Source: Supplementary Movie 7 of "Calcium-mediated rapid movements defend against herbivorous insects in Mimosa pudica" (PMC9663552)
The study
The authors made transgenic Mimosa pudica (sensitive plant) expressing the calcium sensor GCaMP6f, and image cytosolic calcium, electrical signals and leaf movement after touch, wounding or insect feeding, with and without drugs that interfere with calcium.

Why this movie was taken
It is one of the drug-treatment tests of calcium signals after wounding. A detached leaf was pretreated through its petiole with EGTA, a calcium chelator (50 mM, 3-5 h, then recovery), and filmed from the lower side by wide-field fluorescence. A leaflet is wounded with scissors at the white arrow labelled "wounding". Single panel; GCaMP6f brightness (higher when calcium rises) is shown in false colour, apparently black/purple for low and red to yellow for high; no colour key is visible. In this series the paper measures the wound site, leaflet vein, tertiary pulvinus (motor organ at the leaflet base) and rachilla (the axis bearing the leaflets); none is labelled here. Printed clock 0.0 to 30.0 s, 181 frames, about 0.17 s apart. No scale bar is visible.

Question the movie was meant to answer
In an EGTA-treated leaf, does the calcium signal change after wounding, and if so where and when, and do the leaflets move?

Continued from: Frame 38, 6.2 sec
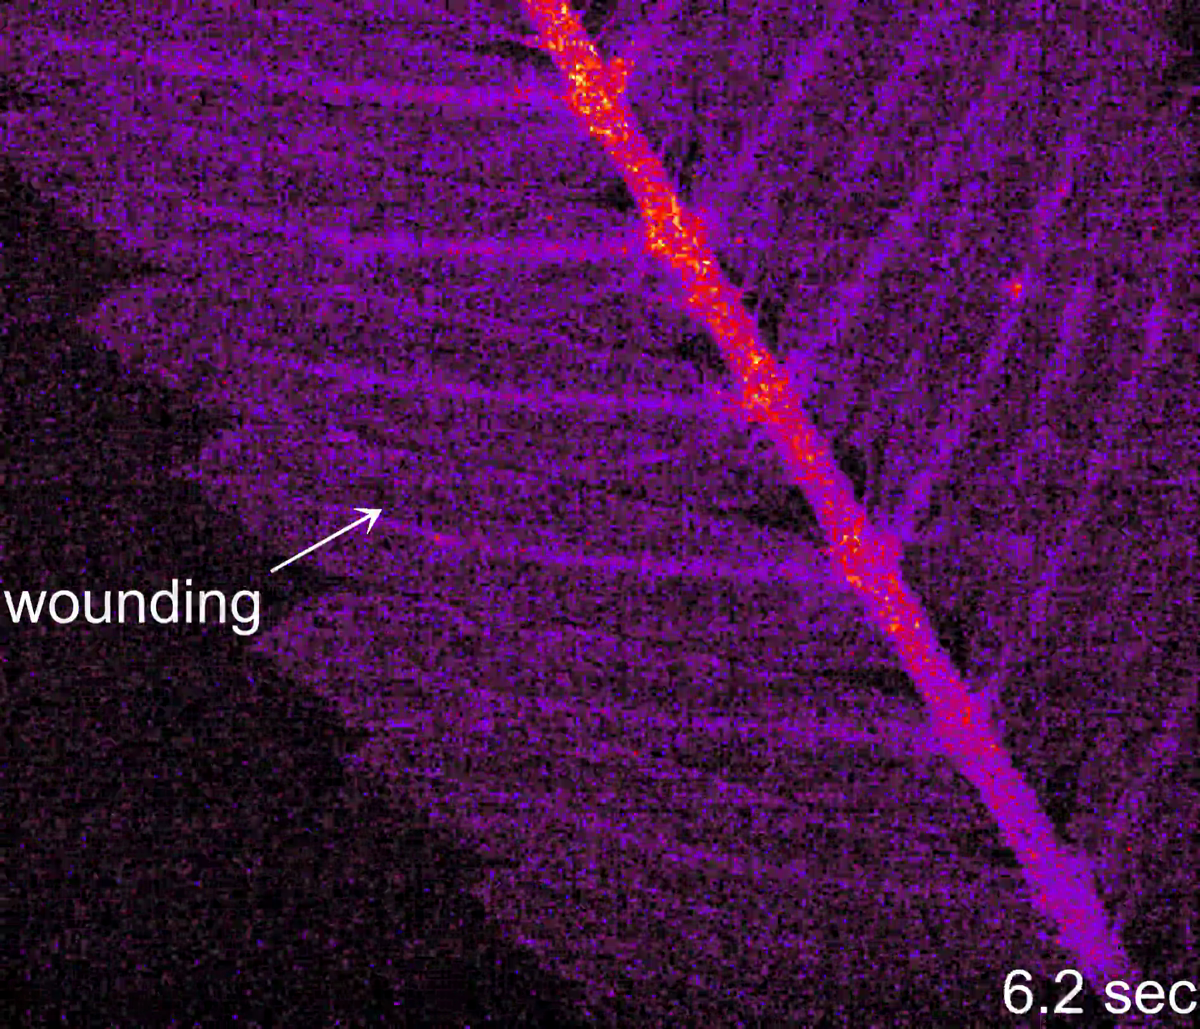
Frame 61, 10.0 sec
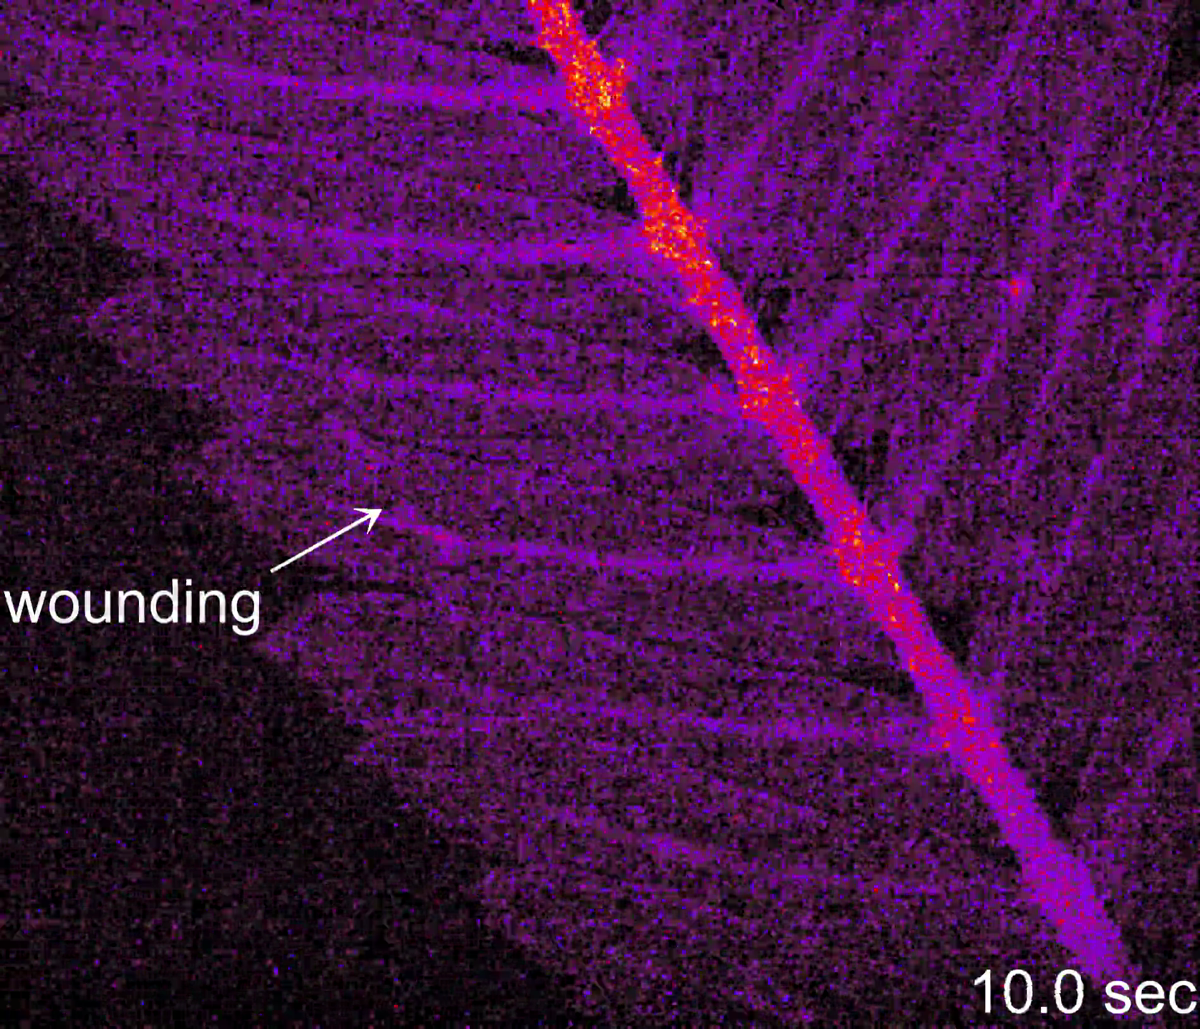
The marked leaflet probably begins a weak calcium rise at its wound, while the rest of the leaf stays at rest. Over these nearly four seconds GCaMP6f climbs slowly along the cut edge and where that edge reaches the midvein, to about twice the starting contrast at that junction by 10 s. Veins of uncut neighbours stay flat. The blade is still settling after being pushed, so refocusing may add to the earliest part of this change.

The rest of the vein toward the base shows little change, and the rachilla only flickers. Leaflets on both flanks keep their angles, so their motor cells have probably kept their turgor.

Damaged cells could release stored calcium or admit what little EGTA left in the wall. The quiet pulvini say little about EGTA yet: in the paper's untreated leaf (Supplementary Movie 5) the signal took about 16 s to travel from the wound along the vein to the rachilla. There, however, the wound site itself brightened clearly within about a second of the scissors' release, so this slow, faint start may be an effect of EGTA, or of a milder cut.

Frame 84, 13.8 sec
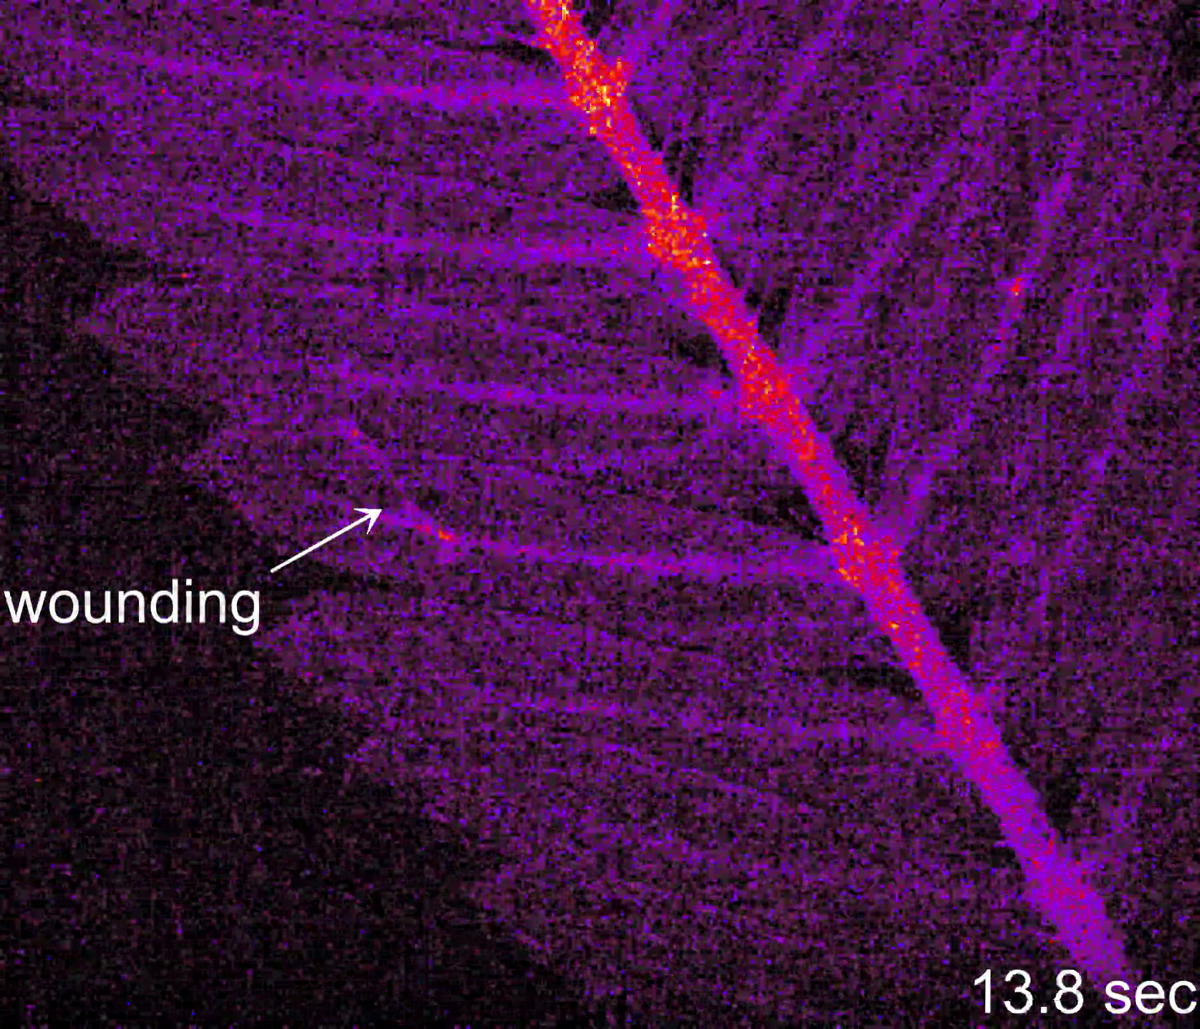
The marked leaflet's calcium rise strengthens but stays at the wound. GCaMP6f keeps climbing where the cut edge meets the midvein, more steeply from about 13 s, and the cut edge itself brightens slightly. The brightest point therefore lies where the scissors reached the vein. A short spur just across the vein also grows clearer in line with the cut edge, which suggests that the slit crosses the midvein. Cells opened or stretched there could release stored calcium or admit what little EGTA left in the wall.

The rest of the vein changes far less, by little more than noise, and the leaflet's insertion and the rachilla show no clear rise. Leaflets stay open; their tips hold position, while the pushed blade of the marked leaflet relaxes very slightly toward its original line, the opposite of a folding response.

Pulvinar motor cells therefore show no sign of having received a trigger. In the paper's untreated leaf (Supplementary Movie 5) the vein signal was likewise still near the wound at this delay, so the lack of spread cannot yet be put down to EGTA.

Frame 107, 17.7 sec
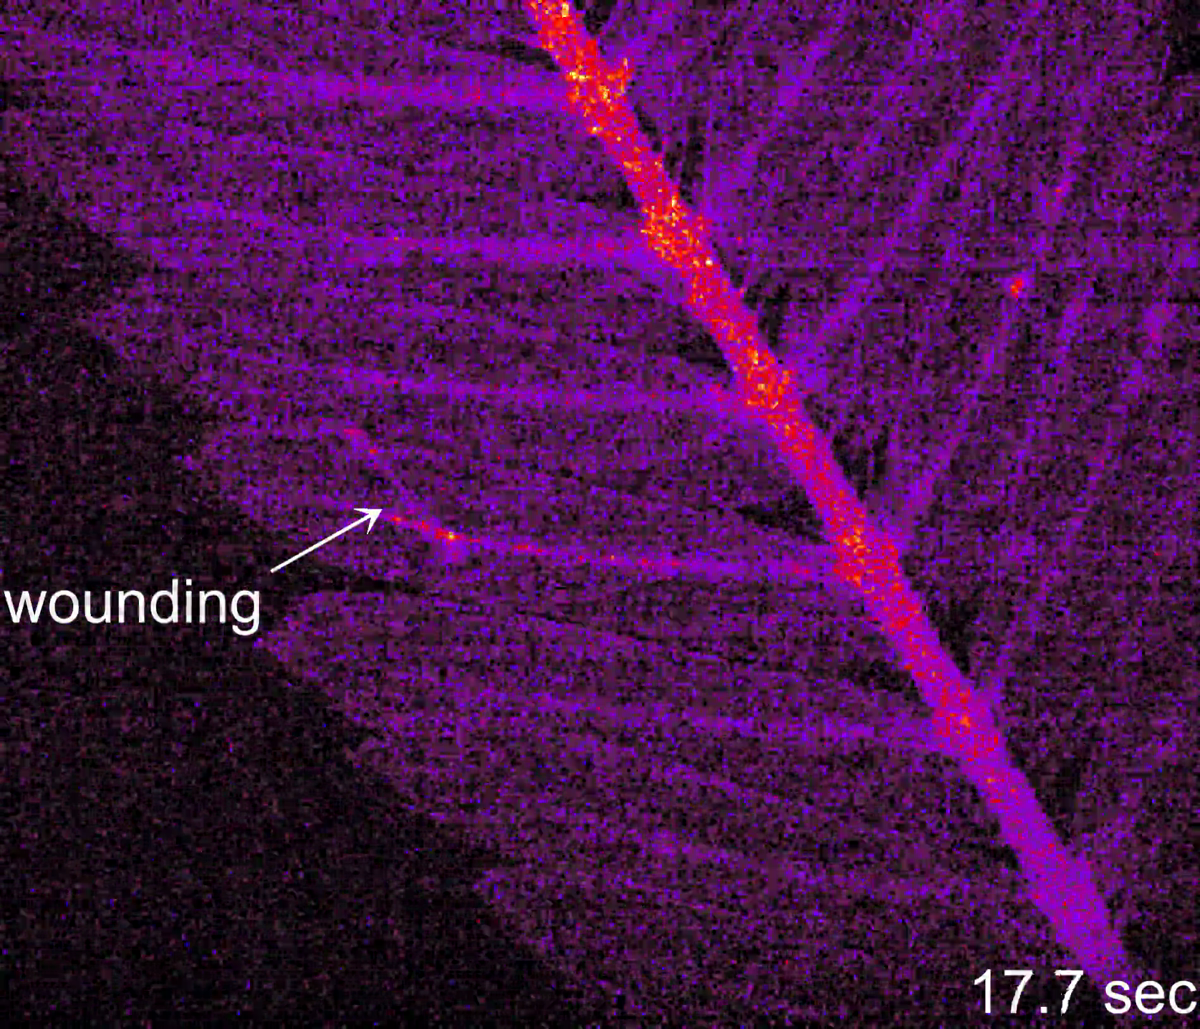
The marked leaflet's vein now carries a weak calcium signal beyond the wound. GCaMP6f keeps strengthening where the cut edge meets the vein, and from about 15 s bright points appear farther along, toward the base. By 17.7 s a thin, broken line runs roughly two-thirds of the way to the insertion. Neighbouring veins show no such line, so a focus change is unlikely. The stretch on the tip side of the cut also brightens, so the signal leaves the wound in both directions.

The inner stretches brighten at nearly the same time, with no front that can be followed cell by cell. The narrow line suggests that vascular or adjoining cells respond while the blade stays near baseline. In Arabidopsis, wound-released amino acids carried by flow in the vasculature can drive such vein signals by opening calcium channels as they pass (PMC9586480); the same may happen here, with EGTA leaving just enough wall calcium, or stored calcium contributing.

The adjoining rachilla shows no clear rise, and the leaflets stay open. The pulvinar motor cells have therefore not visibly responded, perhaps because the signal is too weak or has yet to reach them.

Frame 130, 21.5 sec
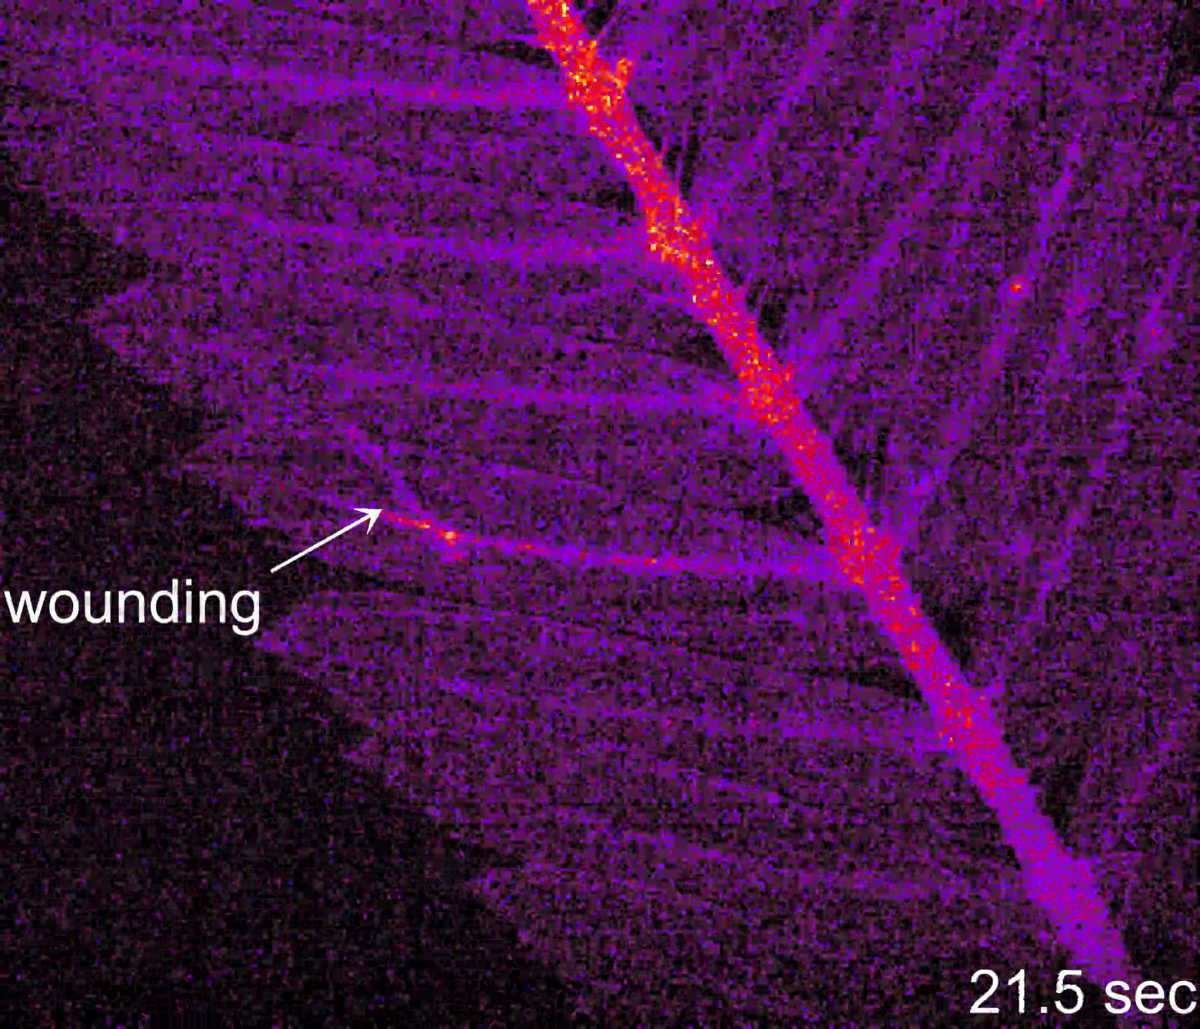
The marked leaflet's vein strengthens its weak calcium signal but does not visibly pass it to the rachilla. GCaMP6f is highest where the cut edge meets the vein and still climbing there. The line farther in also brightens and fills in, most in its first half. Toward the leaflet's base it remains faint, with no clear front emerging, and the last stretch before the insertion stays near baseline. The signal probably loses strength along the vein because EGTA leaves too little wall calcium for each region to regenerate the influx, although dim deeper tissue could hide a small rise.

The cut edge holds the modest brightness it gained earlier, and the spur across the vein is clearer. Together they suggest a slit through the midvein, with responding cells along its lips.

The rachilla shows no clear rise, uncut leaflets' veins stay within flicker, and leaflets on both flanks keep their angles. The pulvinar motor cells therefore show no sign of having been triggered: the vein can respond without setting off movement.

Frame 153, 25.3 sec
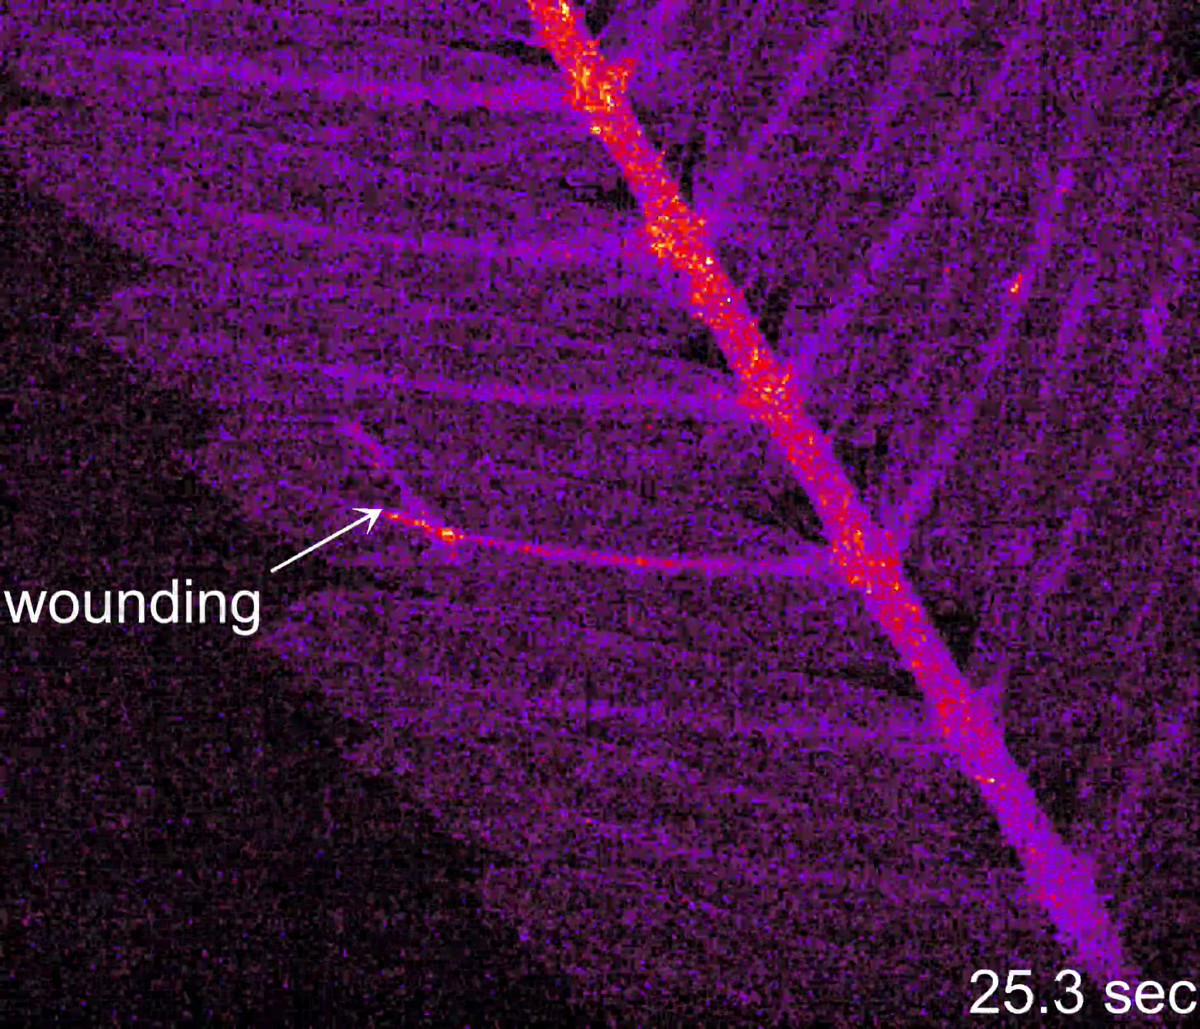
The marked leaflet's vein steadily strengthens its calcium signal but still does not pass it visibly into the rachilla. GCaMP6f stays highest where the cut edge meets the vein, and the line farther in, broken at 21.5 s, fills in to become nearly continuous by 25.3 s. It still fades before the insertion. The stretch on the tip side of the cut brightens too. More cells along the same stretches are probably raising their calcium, without a front advancing; with wall calcium scarce, each may respond too weakly to excite the next region strongly.

The cut edge and the spur across the vein no longer change, so the cut blade tissue has levelled off while the vein is still responding. That fits a signal carried by the vascular strand rather than one spreading evenly from the wound.

The rachilla shows no clear rise, the uncut veins stay within flicker, and the leaflets keep their angles. About ten seconds of vein signal has therefore produced no visible pulvinar response. In the paper's untreated leaf (Supplementary Movie 5), a vein signal reached the rachilla and folding began within about four seconds of appearing in the middle of the leaflet. That contrast supports EGTA limiting transmission to the motor cells, though a weaker wound remains possible.

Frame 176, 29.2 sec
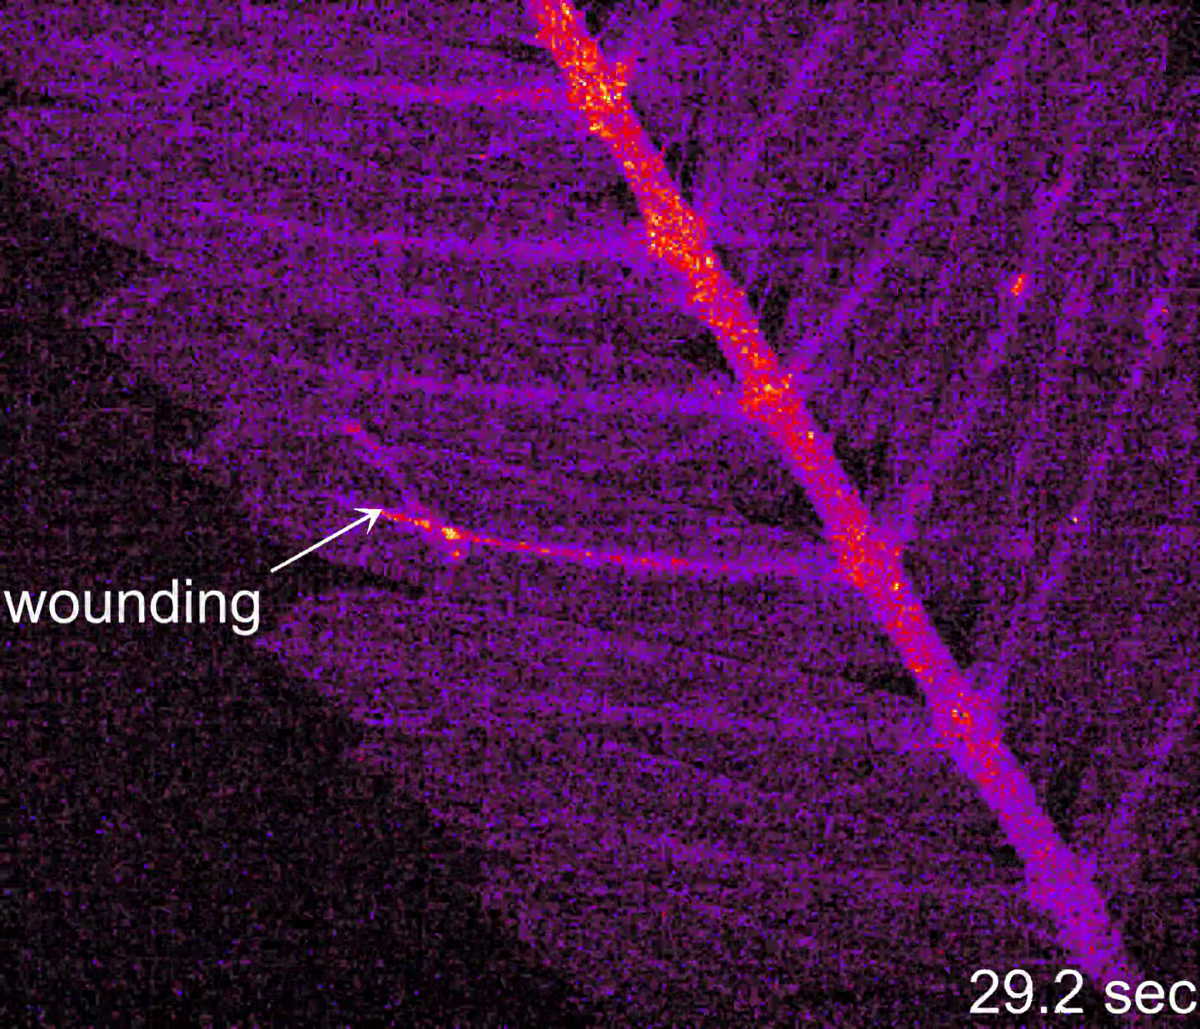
The marked leaflet's vein holds its calcium signal to nearly the end of the movie without visibly passing it on. GCaMP6f levels off where the cut edge meets the vein, where entry or release now probably balances removal by pumps. The vein to either side is not at a plateau: the stretch toward the tip and the thin line toward the base still brighten slowly. The line is nearly continuous but fades before the insertion, so too little wall calcium probably remains to excite the last stretch strongly.

The cut edge and the spur across the vein keep a steady brightness. They form one slanting line through the brightest point, as a slit through the midvein would, though the scissors were never seen making it.

Uncut veins only flicker. The rachilla beside the marked insertion may be a few percent brighter than before, at the limit of detection. The leaflets stay spread. The gap below the arrow has widened slightly because the pushed blade has eased back toward its original line, which is not folding. Calcium therefore rises locally and weakly, with no visible pulvinar response. This fits EGTA limiting signal spread: the paper's untreated leaf (Supplementary Movie 5) had folded its leaflets by this time.

